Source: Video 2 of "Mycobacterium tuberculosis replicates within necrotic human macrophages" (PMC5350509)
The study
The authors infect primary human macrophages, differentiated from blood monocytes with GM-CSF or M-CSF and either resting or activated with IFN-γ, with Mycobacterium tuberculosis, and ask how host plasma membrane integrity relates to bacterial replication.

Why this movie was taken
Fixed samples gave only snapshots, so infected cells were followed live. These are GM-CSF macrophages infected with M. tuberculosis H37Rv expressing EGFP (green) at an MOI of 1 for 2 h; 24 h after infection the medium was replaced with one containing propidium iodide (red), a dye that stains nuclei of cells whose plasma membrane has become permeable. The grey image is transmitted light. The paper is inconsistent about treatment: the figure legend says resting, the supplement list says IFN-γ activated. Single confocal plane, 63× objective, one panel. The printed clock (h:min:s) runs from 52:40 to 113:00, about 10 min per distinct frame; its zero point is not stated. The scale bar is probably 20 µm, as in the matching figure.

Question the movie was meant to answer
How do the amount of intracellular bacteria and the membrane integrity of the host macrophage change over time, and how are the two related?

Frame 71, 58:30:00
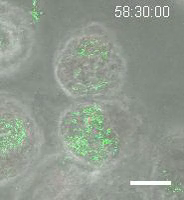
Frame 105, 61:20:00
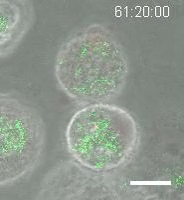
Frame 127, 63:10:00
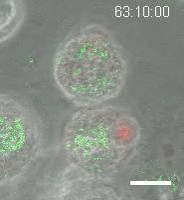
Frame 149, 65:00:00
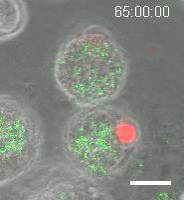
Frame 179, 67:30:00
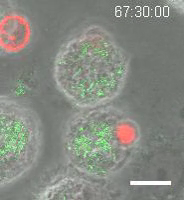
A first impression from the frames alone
The upper macrophage slowly enlarges its profile by about a quarter over two days without a nucleus staining. Seen, estimated by eye: the outline is about 34-35 µm wide at 57:50-61:20, about 37 µm near 80:00, about 40 µm near 91:50 and about 42-43 µm by 99:30-109:30, if the bar is 20 µm. The bacteria-poor side widens too and its bacteria spread toward the margin. The notes call this cell nearly static and miss the trend. Established: the ruptured cells here balloon within about half an hour, so a change over 45 h is a different process. Inference: slow flattening or spreading, failing volume control behind a still sealed membrane, expansion driven by bacterial growth, or relaxation of a corpse. This cell could be the movie's best case of a long-lived, heavily loaded host, so its nature bears on the main question.

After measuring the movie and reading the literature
An infected macrophage, probably already dead, slowly enlarges
One tuberculosis-infected macrophage widens by about a fifth over two days, but it was probably dead when the movie began: its interior is frozen from the first frames and a faint stained nucleus seems to lie out of focus.

Three limits come first. There is no z-stack, vital dye or bacteria-free corpse here, so cause and volume cannot be tested; and a second static cell does not show the outline growth.

In this movie a central macrophage turns propidium-iodide positive near 63 h, while the rounded cell above it was thought to persist without nuclear staining and slowly widen. The widening of that one cell is real in the images: its width rises one-way from 74 to 88 pixels between about 58 and 102 h, a fifth rather than a quarter. Its interior stretches with it, 19% across and 9% down, by a tracker that returns 1.00 on undilated and 1.13 on 15%-dilated synthetic frames. Focus swings do not drive it in any simple way, though a weak level correlation (r=0.41) leaves room for a contribution. Zoom is excluded by cell spacing. Absolute sizes in the first note are probably doubled: the supplement gives a 10 um bar, and what appear to be the same cells in Fig. 2G are about 20 um wide.

What changes is the identity of the cell. Its interior is frozen from the first frames: short-lag correlation is 0.82, against 0.40 in the central cell while alive and 0.87 after staining. Mahamed et al. used this stillness as a death marker in the same kind of infection. A nucleus-sized red spot by its polar bump follows the corpse nucleus through focus (r=0.91; opposite pole 0.40). I infer a stained nucleus out of plane. Against this, the spot is dim, never in focus and only diffuse haze early on, and Fig. 2G shows no focused red nucleus there. It is therefore probably, not certainly, a corpse rather than the movie's best long-lived host.

How general is the enlargement? Interiors dilate in 3 of 3 static infected cells, including the proven corpse. Outline growth is clear in 1 of 3: the corpse's free edge moves out little, and the left cell's outline stays or shrinks, height 89 to 81 pixels. That mismatch could mean internal rearrangement or changing optical section, and it lowers my confidence in any shared corpse swelling. Bacterial pushing is weakly supported, since green does not rise in the other two.

The paper says leaky cells keep their morphology and plots GFP, not size. I found no report of slow corpse enlargement in open papers. Z-stacks of stained infected cells would decide whether they flatten, swell or are pushed.

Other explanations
1. Living, sealed macrophage slowly spreading or losing volume control (0.15). For: no in-focus PI nucleus; outline growth clear only here. Against: frozen interior from frame 1, focus-following red spot, interior dilation in a proven corpse.

2. Focus drift through a round cell (0.15 as main cause of the widening). For: light level and nuclear signal change with focus; width vs nuclear area r=0.41; left-cell outline and interior disagree, as changing section could give; long-range texture match modest. Against: one-way rise through large focus swings; adjacent-window texture continuously trackable while stretching.

3. Whole-field zoom (0.02). Against: left-to-upper spacing does not change as a zoom predicts; lower nucleus stays near 600-660 px.

4. Bacterial growth pushing the cell open (about 0.25, as mechanism). For: above-threshold green pixels in the upper cell rise from 164-343 to 516. Against: its summed green changes little (699 to 743), and green falls or stays level in the other two while their interiors dilate. Single-plane, compressed GFP is a weak measure.

5. Passive flattening, settling or gel-like swelling of remains (about 0.4, as mechanism). For: slow, little tied to green. Not separable without z.

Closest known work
Nearest: PMC5319838 (Mahamed 2017; opened by keyword). Same: Mtb-infected human monocyte-derived macrophages, growth inside persistent dead cells, death scored by loss of internal movement and matched to DRAQ7. Left as new: slow enlargement of one outline (1 of 3 cells) and interior dilation (3 of 3) after movement has stopped; not in the passages read.

PMC5350509 (source; opened): growth in leaky cells that keep their shape; no size measured.

PMC10611922 (opened by keyword): pyroptotic corpses keep organelles and swell. Differs: 3 h, no infection.

PMC6980413 (opened by keyword): dead cells expand and rupture on trypan blue, not on PI. Differs: dye-induced, minutes.

PMC3720895 (search opening only): necrotic water uptake within 1-2 h of electric pulses.

PMC10642369 (search opening only): Mtb cords compress nuclei.

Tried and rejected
My first version said all three cells enlarge; outline checks showed the left cell's outline does not, so that claim is withdrawn. Ray-based edges gave noisy right edges and were replaced; the a check script crashed after printing its table and most correlations, which are used. The first affine fit failed on the moving living central cell; its values before frame 151 are discarded. Green as a driver did not follow dilation in all cells. Video 1 was too coarse. Seven searches found no report of slow corpse enlargement in openly licensed papers.

